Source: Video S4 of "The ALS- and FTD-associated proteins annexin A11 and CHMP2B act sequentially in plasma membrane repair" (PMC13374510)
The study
The authors damage the plasma membrane of cultured human CAL-51 cells (a breast cancer line) with a laser or a pore-forming toxin, and test what annexin proteins and the ESCRT-III protein CHMP2B do in the response.

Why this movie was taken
It compares cells given control siRNA with cells given siRNA against the annexins ANXA7 and ANXA11. All cells stably express CHMP2B-L-mEGFP (green). Propidium iodide (PI, magenta), a dye that binds nucleic acids and is used to report plasma membrane damage, is in the medium at 160 µg/mL. A multi-photon laser ablates a single pixel at the plasma membrane at T = 0, at the arrowhead. The clips appear to be joined one after the other: a title card, then control siRNA, with ANXA7/ANXA11 siRNA at the end. Frames are 5 s apart, with ablation after the first 5 frames according to the methods; the last printed time is 1190 s. Scale bar 5 µm.

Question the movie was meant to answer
After a laser wound, where, how much and for how long does PI signal appear, and does this differ between control and ANXA7/ANXA11 siRNA cells?

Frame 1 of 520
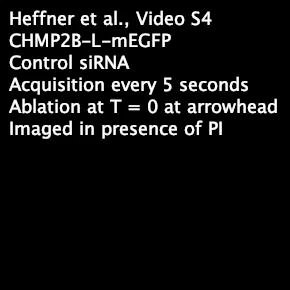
The system is the plasma membrane of a cultured CAL-51 cell and the machinery that reseals it after a wound. An intact bilayer keeps out propidium iodide (PI), a charged dye that fluoresces strongly once bound to nucleic acid. A laser hole should let PI reach cytoplasmic RNA near the wound and, if entry continues, nuclear DNA, so its signal reports where the barrier failed and how much dye got in. Because bound PI can stay bright after resealing, the end of further accumulation is a better sign of closure than loss of signal.

In other work, calcium entering through a wound draws annexins to acidic phospholipids within seconds, where they can bind and gather membranes, and ESCRT-III polymers assemble at damage sites and can help shed injured membrane. CHMP2B-L-mEGFP will show where this ESCRT-III subunit collects. Depleting ANXA7 and ANXA11 tests whether cells need these annexins to limit PI entry; ALG-2, a calcium-binding protein that interacts with both, is one plausible link to ESCRT-III.

No cell is visible yet: this is the title card for the control siRNA clip, so the membrane's state before wounding, baseline PI and resting CHMP2B distribution remain to be seen. These control cells, with both annexins presumably present, will set the reference.

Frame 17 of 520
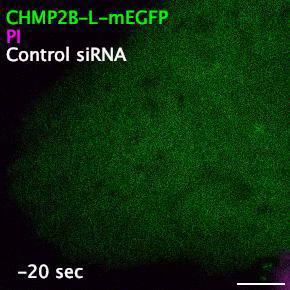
The unwounded control cell is keeping PI out: 20 s before ablation its interior shows essentially no PI signal despite the dye in the medium, so the plasma membrane is intact and later PI inside this cell can be judged against a near-zero baseline.

CHMP2B-L-mEGFP is spread through the cell with only a few faint brighter spots and no enrichment along the edge. This fits a mostly soluble pool; in other work, ESCRT-III subunits stay largely as inactive cytosolic monomers until recruited to membrane. The signal fades toward the margin, probably because the cell thins there, and small dim patches are probably organelles or vesicles that exclude the protein. Any local CHMP2B build-up after the wound should therefore stand out.

PI already labels material just beyond the cell's lower right margin, possibly a damaged neighbour or nucleic-acid-containing debris. It predates the laser, so it must not be counted as wound-induced entry.

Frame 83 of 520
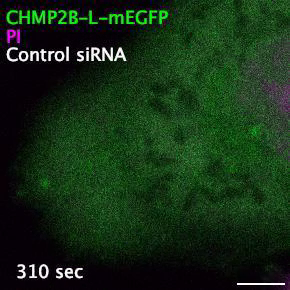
The laser opens the control cell's membrane at its tip, and PI bursts in and then very probably stops entering within seconds. At 0 s dye is densest at the wound and already spreads through the nearby cytoplasm. PI in view peaks at 5 to 10 s; at the wound it has halved by 15 s and is almost gone by about 40 s. With dye still outside, that quick loss fits early resealing, with the dye already inside spreading away. It reaches what is probably the nucleus, about 25 µm from the wound, and builds up there until about 310 s, with a brighter area that may be a nucleolus. Since no fresh PI appears at the wound, this late nuclear gain most likely comes from transfer out of cytoplasmic RNA rather than an open hole.

CHMP2B gathers after the burst, not during it. From 30 to 35 s small spots form along the margin around the wound and several micrometres inside it, and by 65 to 75 s the largest collection sits at the wound itself, about 1.5 µm wide, consistent with ESCRT-III assembling on damaged membrane. Most spots are gone by 145 s. One compact focus persists and travels about 2.5 µm inward by 310 s as it dims, which could mean ESCRT-III on membrane taken into the cell. The spot beside the nucleus predates wounding, so it is probably an endosome.

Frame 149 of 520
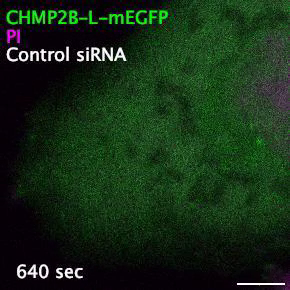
The control cell shows no further entry through 640 s. PI does not build up again at the wounded margin or in the cytoplasm, and the nuclear signal stops climbing at about 310 to 370 s and then holds nearly level, with only its brightest patch, the probable nucleolus, dimming slightly. With dye still outside, an open hole should have kept adding PI, so the level nuclear signal strengthens the case for resealing. The cell also keeps its overall shape and its diffuse CHMP2B pool.

The CHMP2B focus inside the wound can be followed from the earlier interval. It dims and broadens as it moves deeper, to about 3.5 µm from its starting place by 445 s, becomes compact and bright again around 470 to 500 s, then fades and is lost by about 585 s. Its near-continuous path suggests one structure, so some ESCRT-III outlasts PI entry by eight to nine minutes, probably on internalized or remodelling membrane; its changes in brightness may come from moving in and out of the focal plane. Curved, CHMP2B-excluding organelles, probably mitochondria, keep moving and changing shape, consistent with a living cell.

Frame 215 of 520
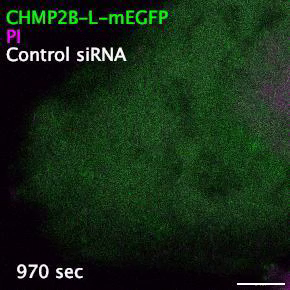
The repaired control cell holds its barrier through 970 s: PI does not re-enter from the wounded margin, the cytoplasm gains none, and the nuclear signal stays faint with no sustained rise. That is more than ten minutes without renewed accumulation despite dye outside, so the closure looks durable. A faint PI-positive speck remains at the tip of the margin near the wound; it does not spread inward, and could be residual damaged material or shed membrane with bound RNA.

CHMP2B forms no new lasting focus at the wound, consistent with ESCRT-III assembly there having ended and its subunits having returned to the diffuse pool. The spot beside the nucleus persists, though less sharply, as expected for an endosome.

The cell's upper left edge becomes a rounder lobe, probably ordinary cortical remodelling, since no PI enters with it. CHMP2B-excluding organelles keep rearranging; their blurring by 970 s may be focus drift rather than loss.

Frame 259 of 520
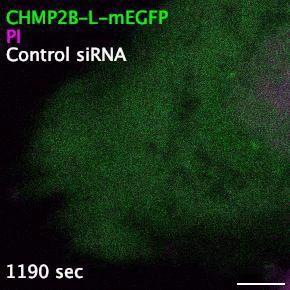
The control cell ends its recording still sealed while actively reshaping the edge it repaired. Through 1190 s no PI enters from the margin and the nuclear signal stays faint, so the reference outcome is a brief early influx followed by roughly 18 minutes or more without visible renewed accumulation.

From about 1080 s the margin beside the wound becomes more lobed: a notch deepens next to the thin tip that still carries the PI-positive speck, while the lobe below it rounds up and its diffuse CHMP2B signal brightens. Without puncta, this brightening more likely means thicker cytoplasm in the focal plane than ESCRT-III recruitment. Local actomyosin retraction, with cytoplasm filling the lobe, is a plausible cause; the tip may be held by adhesion.

The CHMP2B spot beside the nucleus is sharp again and CHMP2B-excluding organelles reappeared after 970 s, supporting focus drift as the cause of their blurring. A small new spot near the nucleus lies far from the wound, so it is probably endosomal.

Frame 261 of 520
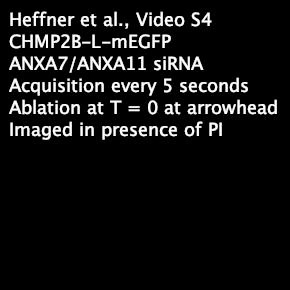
The control cell closes its record still excluding PI at 1195 s. Both CHMP2B spots near the nucleus fade in the final 5 s, but they had been brightening and fading from frame to frame for the previous minute, so this is more likely small movement in and out of focus than ESCRT-III disassembly. The PI-labelled nuclear area does not change.

The title card now introduces a cell given ANXA7/ANXA11 siRNA, with no cell visible yet. If these annexins help close or cap the hole, PI should keep entering for longer than the control's burst of a few seconds and load the nucleus more heavily. CHMP2B would then help locate the defect. Few or late puncta would suggest the annexins act upstream of ESCRT-III recruitment; in other cell lines, losing ANXA7 [PMC6491720] or ANXA11 [PMC13486606] impaired recruitment of another ESCRT-III subunit, CHMP4B, to laser wounds. Abundant CHMP2B with continued PI entry would instead suggest that ESCRT-III assembly alone is not enough. siRNA may leave residual protein, other annexins may compensate, and wound size can vary, so one cell per condition can only illustrate a difference.

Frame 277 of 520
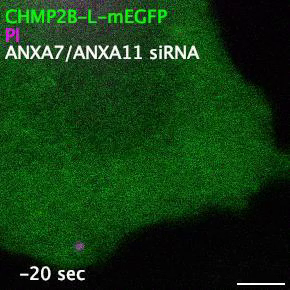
The cell given ANXA7/ANXA11 siRNA is largely keeping PI out before wounding: 20 s before ablation, most of its cytoplasm and the dimmer central region, probably the nucleus, show little PI. Depletion of these annexins has therefore not left this cell's resting membrane grossly leaky, which fits their expected role as calcium-triggered responders rather than constant parts of the barrier.

The baseline is less clean than in the control. A compact PI-positive speck lies within the cell's outline near its lower margin, perhaps nucleic-acid-containing debris stuck to the surface or taken up by endocytosis. A weak PI haze also lies over the upper part of the cell, possibly from out-of-focus material. Both predate the laser and must not be counted as wound entry.

CHMP2B-L-mEGFP is diffuse, with no distinct puncta or enrichment at the edge, so a mostly soluble ESCRT-III pool appears available. Whether it can assemble at a wound is still untested.

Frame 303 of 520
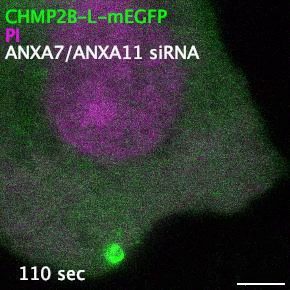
The cell depleted of ANXA7/ANXA11 takes in a larger and longer pulse of PI than the control before it slows entry and gathers CHMP2B at the wound. PI floods in at 0 s, and by 15 s it labels the side of the nucleus facing the wound, about 9 µm away. PI in view climbs until about 20 s, and signal at the wound takes about 45 s to halve, against about 15 s in the control, so the hole probably stayed open longer or was larger. PI then fills the nucleus and a probable nucleolus and nearly levels off there by 100 to 110 s. The wounded margin bulges outward within 5 to 10 s and draws back by 110 s, probably because local swelling or weakened cortex lets it bleb.

Diffuse CHMP2B falls by about a sixth by 50 s and then holds steady, whereas it barely changed in the control. A loss that stops this abruptly fits protein leaking out until the hole closes better than bleaching; the wound assembly seen in this plane could account for only a small part of it.

CHMP2B forms small edge spots by 25 s and a ragged ring 3 to 4 µm across at 45 s, which tightens by 110 s into one focus about 2 µm wide with a faint centre. ESCRT-III recruitment therefore does not strictly require normal levels of these annexins here, though residual protein may help. The assembly is larger than the control's wound focus, perhaps because more injured membrane needs handling.

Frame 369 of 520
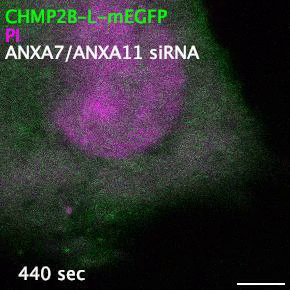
The ANXA7/ANXA11-depleted cell keeps its CHMP2B assembly for about two minutes, then loses it quickly, and its wounded edge pulls back. The ring-like focus of 110 s fills into a compact body, stays bright to about 190 s, then shrinks and fades to a faint remnant at the margin by 220 to 230 s. A faint CHMP2B streak outside the cell in a single frame at 220 s makes shedding possible, though disassembly or a focus shift could also explain so rapid a loss. Only small, changing spots follow.

PI does not flood in again at the wound. Nuclear PI holds level until about 225 s and then brightens by about a fifth by 440 s, whereas the control's nucleus had levelled off by then. Transfer from cytoplasmic RNA or a slow residual leak could add dye. However, the nuclear outline enlarges and CHMP2B signal within it also rises while cytoplasmic CHMP2B falls, so the focal plane, or the nucleus itself, is probably shifting too. Complete sealing is unproven, but so is a leak.

From about 220 s the lower margin retracts beyond its pre-wound outline and dims, probably through actomyosin contraction and thinning. The PI speck seen from about 205 s may be the pre-wound one returning to focus, so it is not evidence of new entry.

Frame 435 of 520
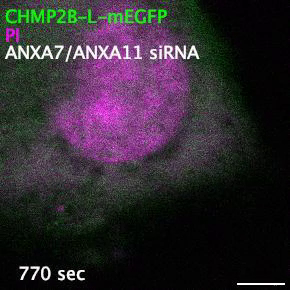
The ANXA7/ANXA11-depleted cell keeps gaining nuclear PI, ever more slowly, with no second flood at the wounded edge. From 440 to 770 s nuclear PI rises by about a fifth, mostly before 670 s, while the cytoplasm holds a weak, roughly steady or slightly falling haze. The control's nuclear signal was level over similar times. A slow leak or transfer from RNA could supply the dye, but the nuclear outline also grows by almost a tenth and its CHMP2B signal holds while cytoplasmic CHMP2B drops, so a changing focal plane or nuclear shape may contribute. The movie does not decide between these.

Small CHMP2B spots near the retracted margin at 440 to 550 s are mostly gone by 605 s, and no large focus re-forms, so any leak is not provoking visible sustained ESCRT-III assembly here. From about 550 s a faint PI-positive speck appears just outside the receding edge, where the CHMP2B focus had been. It stays put as the cell draws away, so it is probably damaged or shed material with bound nucleic acid left at the wound, like the speck at the control's wound tip.

Diffuse cytoplasmic CHMP2B dims broadly, probably through bleaching and thinning. The lower margin draws back further, but the rest of the cell shows no gross collapse.

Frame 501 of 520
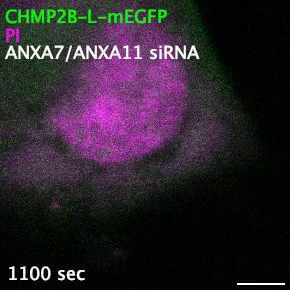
The ANXA7/ANXA11-depleted cell holds a high nuclear PI load through 1100 s but has almost stopped gaining: nuclear signal rises only about 2% from 770 s, and no new burst appears at the wounded edge. Cytoplasmic PI beside the nucleus falls by more than a tenth; it only looks richer because CHMP2B-L-mEGFP fades faster around it. A plateau with a falling cytoplasmic haze gives no sign of continuing entry, although a very small leak balanced by bleaching cannot be excluded. The contrast with the control's faint but likewise level nuclear signal persists.

CHMP2B forms no lasting focus as its diffuse signal keeps dimming. The lower cytoplasm continues to thin or retract, nearly vanishing around the older PI speck, while the separate speck at the former wound stays behind outside the edge. The upper edge briefly bulges from about 795 to 885 s, filled with CHMP2B-rich cytoplasm but little PI, and draws back, suggesting that its cortex remains active.

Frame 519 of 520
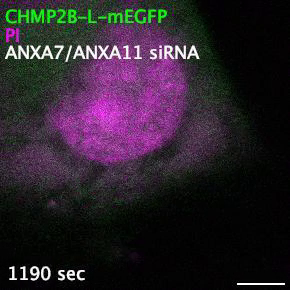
The ANXA7/ANXA11-depleted cell ends its record with a heavily PI-loaded nucleus but no further gain: from 1100 to 1190 s the nucleus and its probable nucleolus hold level, and the cytoplasmic haze goes on weakening. Sealing would explain this, but so would a small leak balanced by bleaching or binding sites nearing saturation, so closure remains unproven.

CHMP2B forms no new focus, and the cell keeps its nuclear outline and overall shape, so nothing suggests that it is collapsing.

Across the two clips, both cells took in an immediate burst at the wound and both nuclei ended at a steady PI level. The control's burst halved by 15 s, and its nucleus filled modestly until about 310 s and then held. The depleted cell's burst took about 45 s to halve, its nucleus filled much more brightly, and it gained until about 770 s, despite assembling abundant CHMP2B. That fits these annexins helping to limit early entry alongside ESCRT-III, although wound size may differ, the depleted cell's nucleus lies closer to its wound, and each condition is one cell.

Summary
A laser hole lets propidium iodide (PI) reach cellular nucleic acids until the cell closes it; CHMP2B shows where ESCRT-III gathers meanwhile. Both cells largely excluded PI at −20 s, with CHMP2B mostly diffuse.

In the control, PI burst in at the wound at 0 s, peaked at 5–10 s, halved there by 15 s and was almost gone by about 40 s. Spreading dye labelled the probable nucleus weakly until about 310 s, after which its signal held level. CHMP2B spots formed from 30–35 s, with a focus about 1.5 µm wide at the wound by 65–75 s; one compact focus then moved inward and lasted to about 570 s. No renewed entry was visible through 1195 s, so the cell very probably resealed.

The ANXA7/ANXA11-depleted cell also flooded at 0 s, but its wound signal took about 45 s to halve, its margin bulged, and its nucleus filled strongly by 110 s, then gained again from about 225 s to 770 s before levelling off. CHMP2B formed a ragged ring at 45 s, tightened by 110 s and mostly disappeared between 190 and 230 s. CHMP2B recruitment therefore does not require normal levels of these annexins here, but it did not prevent heavy PI loading.

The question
Partly answered. In the control, PI entered at the arrowed margin in frame 21, peaked in frames 22–23 and was nearly gone there by frame 29, leaving a weak nuclear signal that rose to frame 83 and then stayed level to frame 259. In the depleted cell, PI entered in frame 281, peaked at the wound in frames 282–283, halved there by frames 289–290 and filled the nucleus, which stayed bright to frame 519. Depletion thus went with an early pulse lasting about three times as long and much more nuclear PI, although wound-side signal was transient in both cells.

Bound PI does not time closure exactly, so delayed sealing is inferred. Each condition is one cell; wound size may differ, and the control nucleus lies farther from its wound (about 25 against 9 µm) and partly outside the field.

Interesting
1. CHMP2B made a ring that tightened to about 2 µm after depletion, against spots and a smaller focus in the control. Depleted cells carrying ANXA11 mutants in another movie of this study (Video S5) also built large CHMP2B patches, but an untreated cell (Video S2) made a focus of about 2 µm. Wound size alone can matter: in worm epidermis, small wounds recruit focal ESCRT-III and large ones a circumferential assembly [PMC13762749]. The shape is clear; its link to depletion is uncertain. Test: matched wounds with a membrane dye in 3D, and siRNA-resistant ANXA7 or ANXA11.

2. Diffuse CHMP2B fell by about a sixth in the depleted cell by 50 s and then stopped falling, but barely changed in the control. Protein leaking until closure is my best explanation, which would put closure near 50 s; a focus change is possible. Test: express an inert fluorescent protein and compare its loss with PI entry.

3. Nuclear PI in the depleted cell paused from 110 to 225 s, then rose until about 770 s. A small leak, transfer from RNA, or a shifting focal plane could explain this, and I cannot choose; an untreated wounded cell (Video S2) also gained nuclear PI slowly, so it need not reflect depletion. Test: wash PI out or add a second impermeant dye at 300 s, and image in 3D.

4. The depleted cell's wounded margin swelled, returned by about 110–150 s, then retracted or thinned from 220 s, leaving a PI-positive speck where the CHMP2B focus had been. Weakened cortex followed by actomyosin contraction could cause this and leave damaged edge behind. I am fairly sure of the movement, unsure of cause. Test: image actin and myosin with and without myosin inhibition.

